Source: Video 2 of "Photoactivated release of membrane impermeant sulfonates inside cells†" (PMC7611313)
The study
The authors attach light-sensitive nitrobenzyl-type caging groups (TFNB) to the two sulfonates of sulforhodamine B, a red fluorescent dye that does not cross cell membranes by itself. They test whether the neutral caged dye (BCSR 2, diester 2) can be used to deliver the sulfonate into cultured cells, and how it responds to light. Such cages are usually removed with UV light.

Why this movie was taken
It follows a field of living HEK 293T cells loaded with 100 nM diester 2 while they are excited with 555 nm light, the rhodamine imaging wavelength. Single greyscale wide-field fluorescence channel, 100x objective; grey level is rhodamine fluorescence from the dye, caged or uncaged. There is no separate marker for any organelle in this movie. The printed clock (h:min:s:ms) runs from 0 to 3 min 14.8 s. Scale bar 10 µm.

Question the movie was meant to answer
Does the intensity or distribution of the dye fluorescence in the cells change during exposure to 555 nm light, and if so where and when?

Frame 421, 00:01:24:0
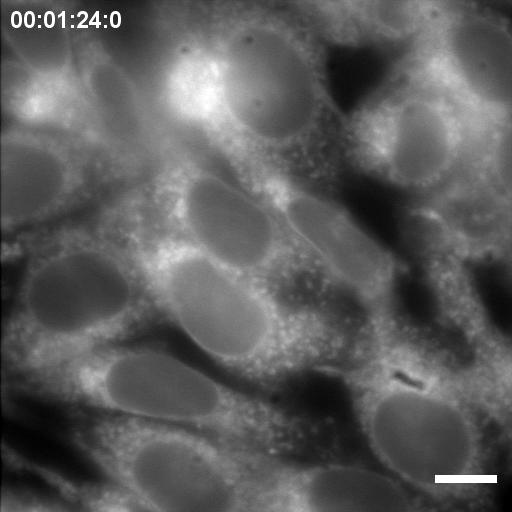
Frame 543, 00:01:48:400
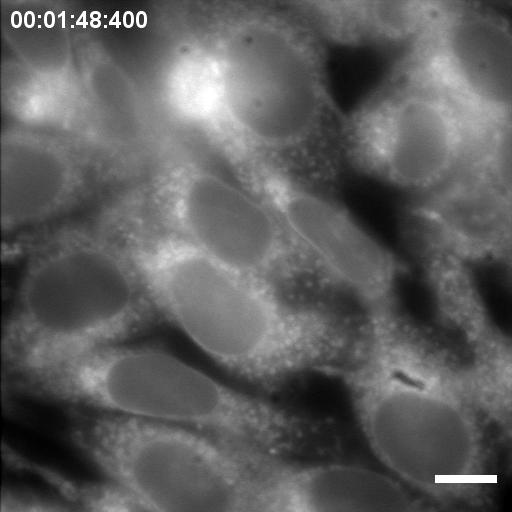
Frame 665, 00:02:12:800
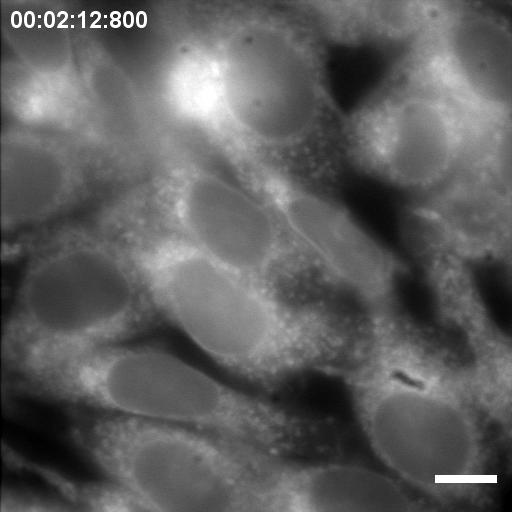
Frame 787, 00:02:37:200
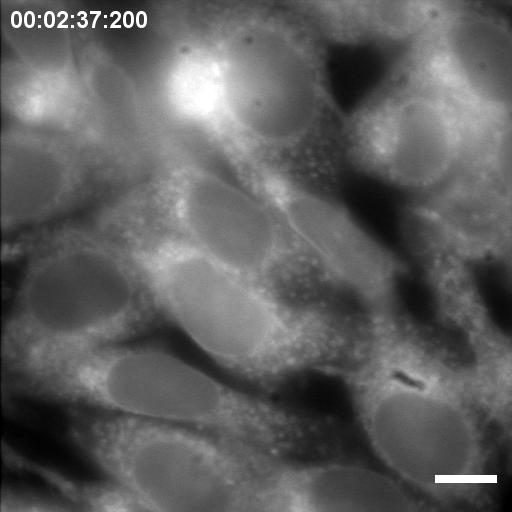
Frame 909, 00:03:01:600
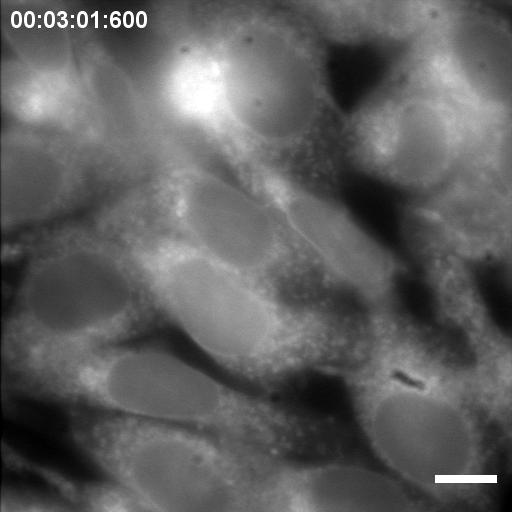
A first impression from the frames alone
Dye-bearing bodies appear to change from short rods or curved threads to rounder dots. In the close-ups up to about frame 390, many bodies look like short rods, commas or worm-like threads. From about frame 501 onward most look like separate round dots, and later they are fainter. The notes record movement and fading but not this possible shape change. If the bodies are mitochondria (a guess: the esterified rhodamine core is cationic), rounding would resemble the known thread-to-grain response to depolarisation or photo-oxidative stress. That would qualify the notes' reading of no photodamage, and depolarisation would give a second, non-photochemical route for dye to leave these bodies and reach the nucleus. Slight defocus could also make rods look like dots.

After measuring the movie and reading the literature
Mitochondria show no general rounding under yellow light
In two small areas of one movie dye-filled mitochondria look shorter late on, but across the field elongated ones lose length almost as often when the movie is followed backwards, so no general light-driven rounding is shown.

Untested first: there is no dark, dye-free or potential-dye time series, so neither photodamage nor depolarisation can be tested directly in this movie.

The bodies are very probably mitochondria, since the paper shows the caged dye overlapping MitoTracker Green in HeLa and HEK 293T cells; this movie itself carries no marker.

In the flagged patch something does change. A curved thread at frames 341-406 becomes a short rod and then nearly a dot by frames 601-640, while a neighbour stays a rod and many bodies were dots from the start. Mean aspect ratio falls from 1.88 to 1.70 there and from 2.15 to 1.86 in a second patch, 2 of 6 patches in all. Noise, lower contrast or blur applied to earlier frames does not reproduce this, and edges stay sharp. The reader therefore saw a local change and not simply defocus. Its size is fragile: a smaller box and an area cap reduce it to 1.74 to 1.69.

A general, one-way change is not seen. Of elongated bodies followed from frame 331 to 631, 154 of 389 lost at least a fifth of their aspect ratio; followed backwards from 631 to 331, 115 of 346 did (p 0.08). Two other pairs of times are closer (130 of 395 against 117 of 338; 137 of 338 against 125 of 335). In synthetic shrinking rods the same test gave 147 of 154 forward, with no elongated rods left to follow backwards. Mean aspect ratio over 60 tiles is 2.00 at the start and 1.99 at the end. In Video 1, a single cell, the forward excess changes sign between two intervals.

Some results lean the other way. In the flagged patch 8 of 9 elongated bodies shortened forward against 3 of 6 backward (p 0.24), fewer elongated bodies are found at 631 than at 331, and one of seven tile comparisons reaches p 0.049 before fading to 0.44. Weak local shortening remains possible, at about 20%.

The depolarisation reading gains no support. In HeLa cells FCCP leaves the caged dye on mitochondria, which speaks against depolarisation as a second release route. HEK 293T mitochondria are punctate even without the diester, so dots alone are not evidence of damage.

Light-induced shortening and rounding of dye-loaded mitochondria is already published. I infer ordinary shape turnover as the best reading, at about 70%. The paper does not discuss shape, and this movie gives little reason to revise its account.

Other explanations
1. Weak, patchy photo-oxidative shortening or fission: about 20%. For: onset near f400-480 (80-95 s of light) in two patches; slight forward excess; chlorin-e6 with light shortens mitochondria in 60-120 s. Against: no lasting field change, not seen in Video 1.
2. Defocus, fading or haze making rods look like dots: about 7%. For: grain contrast falls about 17-22% in these patches. Against: simulated contrast loss, noise and blur leave AR unchanged, edges stay sharp. Axial tilt of single bodies cannot be tested in one plane.
3. Depolarisation with rounding and dye release: about 3%. No potential dye was used, so depolarisation itself is untested. Against its release step: FCCP does not displace the caged dye in HeLa cells (Fig. 4).

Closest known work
PMC10691360 (opened, passages read), nearest: chlorin-e6 plus light shortens mitochondria, about 60% losing at least 20% of length by 120 s, against controls. Same: light, dye, minutes. Differs: deliberate photosensitiser and a clear effect; here forward loss hardly exceeds backward.
PMC8161535 (opened, passages read): illumination swells and rounds dye-loaded mitochondria; nitrobenzene on Cy3 does not reduce phototoxicity. Differs: Cy3 and SIM.
PMC11853634 (opened, passages read): red mitochondrial dyes cause reversible light-induced pearl-necklace shapes in fibroblasts. Differs: phenotype and cells.
PMC7611313 (opened, source): FCCP leaves the caged dye on mitochondria.
PMC10242765 (not opened, search entry): mitochondria-targeted visible-light photocages.
Left as new: nothing established; only the untested possibility that this caged dye does the same weakly.

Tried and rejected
Hessian anisotropy at peaks: too weak. Overlapping-tile test: empty values spoiled the means and p values, replaced. Drift, duplicates, saturation and overall focus: rejected as causes. Loss of motility as a damage sign: not seen. Region-specific time reversal: too few bodies to decide. Six searches, five of them on phototoxicity or shape and one on photocages, found no report of mitochondrial shape change with this dye.

